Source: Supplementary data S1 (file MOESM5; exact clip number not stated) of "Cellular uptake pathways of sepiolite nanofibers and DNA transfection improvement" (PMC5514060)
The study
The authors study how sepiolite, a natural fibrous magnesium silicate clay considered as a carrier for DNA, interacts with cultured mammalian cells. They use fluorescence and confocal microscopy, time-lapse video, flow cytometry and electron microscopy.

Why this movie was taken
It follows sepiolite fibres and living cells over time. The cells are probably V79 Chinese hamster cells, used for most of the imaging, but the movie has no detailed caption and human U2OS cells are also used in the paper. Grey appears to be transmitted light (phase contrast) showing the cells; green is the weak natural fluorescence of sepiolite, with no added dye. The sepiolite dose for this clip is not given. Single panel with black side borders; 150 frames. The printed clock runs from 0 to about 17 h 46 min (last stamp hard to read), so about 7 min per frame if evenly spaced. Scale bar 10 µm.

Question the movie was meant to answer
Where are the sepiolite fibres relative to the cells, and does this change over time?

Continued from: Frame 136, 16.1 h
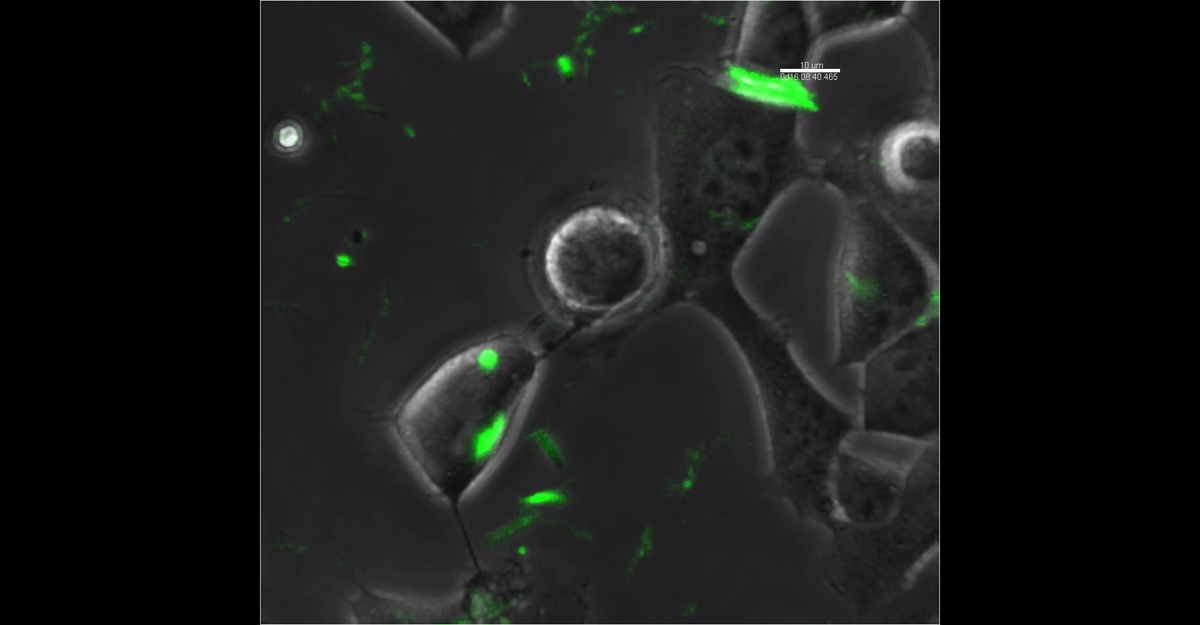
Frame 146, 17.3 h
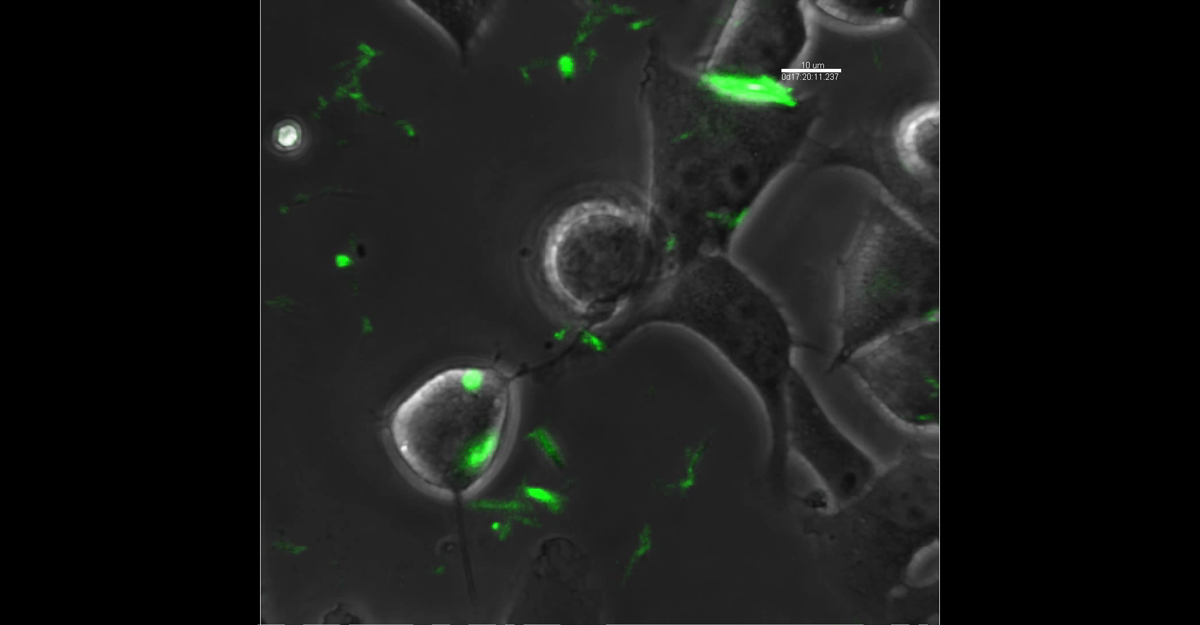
The cells are separating further, and the neighbour is now rounding up with its clay aboard. Its corners pull in and its phase halo brightens, mostly after 17.1 h, while thin strands still tether both ends. The clump shifts about 4-5 µm and the bundle 2-3 µm, both away from the spherical cell, so contraction carries them with the body. The bundle's late blurring probably reflects lifting. Uptake remains unproven.

The angular cell, one of the probable daughters, migrates along the strap that joined it to the opposite cell. A seam separates the two from 16.3 h, and its nucleus travels roughly 25 µm, so by 17.3 h its body lies beside the spherical cell, trailing a tapered tail. The compact cell beside it, its probable sister and now showing a nucleolus, re-flattens and stretches along that tail. Two mobile, nucleated cells from one rounded cell make division the better reading. The cell across the gap loses its broad contacts, leaving a thread, so the openings merge, probably as traction outpaces adhesion.

The large bundle slides about 4 µm along the opposite cell's upper margin. New fibre signal appears on the neighbour's strand from 16.9 h, perhaps surface transport or the old needle returning to focus. Neither rounded cell has divided; most bare-ground fibres stay put.

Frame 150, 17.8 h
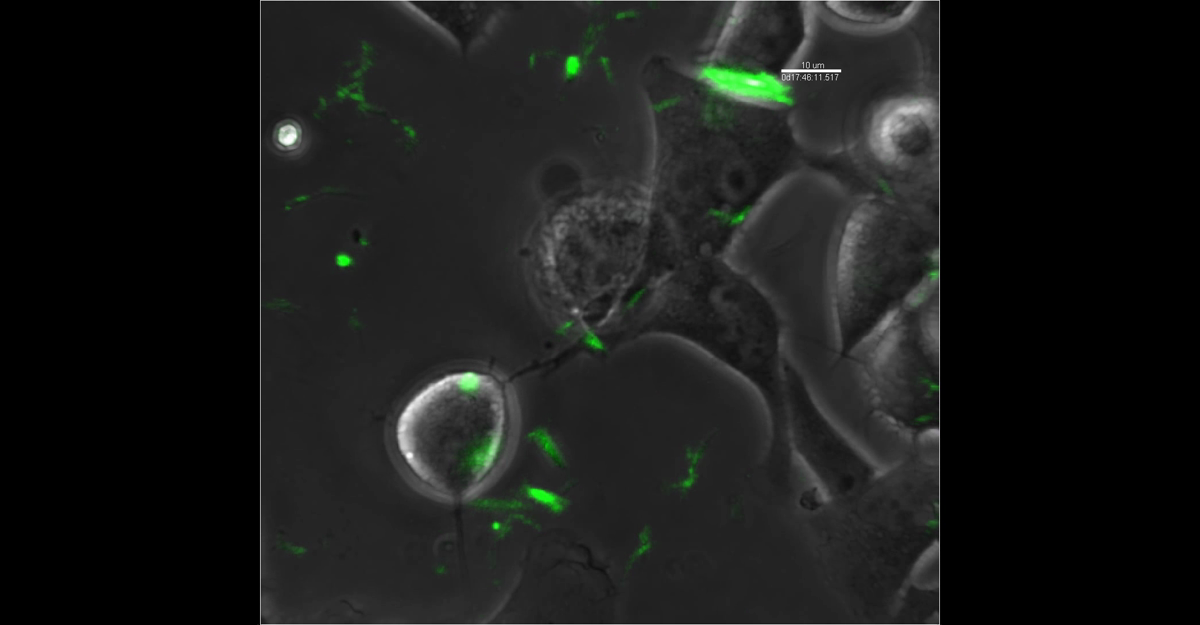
The spherical cell, formerly the migrating cell, is probably dying. It loses its bright phase halo between 17.3 and 17.4 h, its body turns grainy and slightly wider, and a smooth, low-contrast blister, already visible at 17.4 h, grows from about 5 to 7 µm. Such an abrupt drop in refractility suggests that the plasma membrane has become permeable and cytoplasm has leaked or diluted, while the detached membrane balloons. The mitotic rounding I considered therefore now looks less likely than prolonged stress or failed division. Little sepiolite signal lies on this cell beyond fibres at its base, so clay toxicity cannot be inferred; light damage is equally possible.

The neighbour becomes rounder and keeps its halo, so it appears intact. Its clump stays put, while the bundle blurs, probably lifting with the body. The opposite cell withdraws further beside its large bundle, which barely moves.

Over the movie, cells gathered clay and carried it with them, but internalisation remains unproven.

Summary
Adherent cells, probably V79 fibroblasts, crawl by actin-driven protrusion, adhesion and myosin traction, and this machinery also appears to gather clay. At 0 h nearly all detectable sepiolite lay on cell-free ground. The migrating cell swept a needle about 15 µm rearward by 0.9 h. Its neighbour drew in a clump by 3.7 h and a large bundle between 4.6 and 5.8 h, and the opposite cell took a clump at 13.8-14.0 h. Inward speeds of about 0.4-1.2 µm/min fall within retrograde flow reported for the lamellum of spreading cells, 0.05-2.5 µm/min (PMC2535565), though actin was not labelled. Cargo reached the nuclear region, then moved with the cell while still shifting locally.

Two cells divided at about 1.4 h, some 40 minutes after rounding. From about 9.5 h contraction increasingly outpaced adhesion: sheets withdrew, junctions thinned to tethers and gaps opened. A border clump was pulled between two cells and left with one by 16.1 h. Another cell rounded at 13.7 h and probably divided by 14.4 h, its two products later spreading. The former migrating cell became spherical, then lost its refractility at 17.3-17.4 h, probably dying. The neighbour rounded up after 17.1 h, still carrying clay.

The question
Partly answered. The cell-sepiolite relationship clearly changes: at 0 h fibres lie almost entirely outside cell outlines, whereas by 8.8 h a needle overlies the migrating cell and two deposits sit beside the neighbour's nucleus. These deposits remain with the neighbour at 12.5, 14.5 and 17.8 h, including after it rounds. Drift does not explain the captures: one bare-ground clump moved less than 2 µm from 6.2 to 17.8 h, and another lay still for nearly seven hours until a cell margin touched it. Other clay settled, shifted, or stayed at margins or on a tether (14.5 h). The movie shows association and carriage, not uptake: without optical sections or a membrane marker, fibres above, below or inside a cell look alike. Visible objects are bundles; single fibres, mostly 200-400 nm in a related preparation (PMC5093858), might enter unseen.

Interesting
1. Captured clay moves inward, slows near the nucleus, then pivots, and two deposits in one cell move separately. This suggests local cortical flow, perhaps followed by uptake. The movement is well supported; its mechanism is not. On 3T3 cells, coated beads on the lamellipodium move at actin's speed and depend mainly on actin turnover (PMC5299216). Image labelled actin and membrane in three dimensions, with myosin, Arp2/3 or dynein inhibitors.

2. Two cells appear to compete for a clump along a sepiolite-bearing tether (13-16 h), so contacts might redistribute clay between cells. Moderate confidence in the pulling, low in true transfer. Mix differently labelled cells, preload one population and track fibres.

3. A cell rounded from about 8.1 h never visibly divides, although two early divisions took about 40 minutes and a later probable one was similar; the spherical cell apparently dies. This could mean mitotic arrest, detachment, phototoxicity or clay stress. Confidence is high for prolonged rounding, moderate for death and low for cause, since the paper's other clips all contain clay. Use histone and permeability markers, with no-clay and low-light controls.

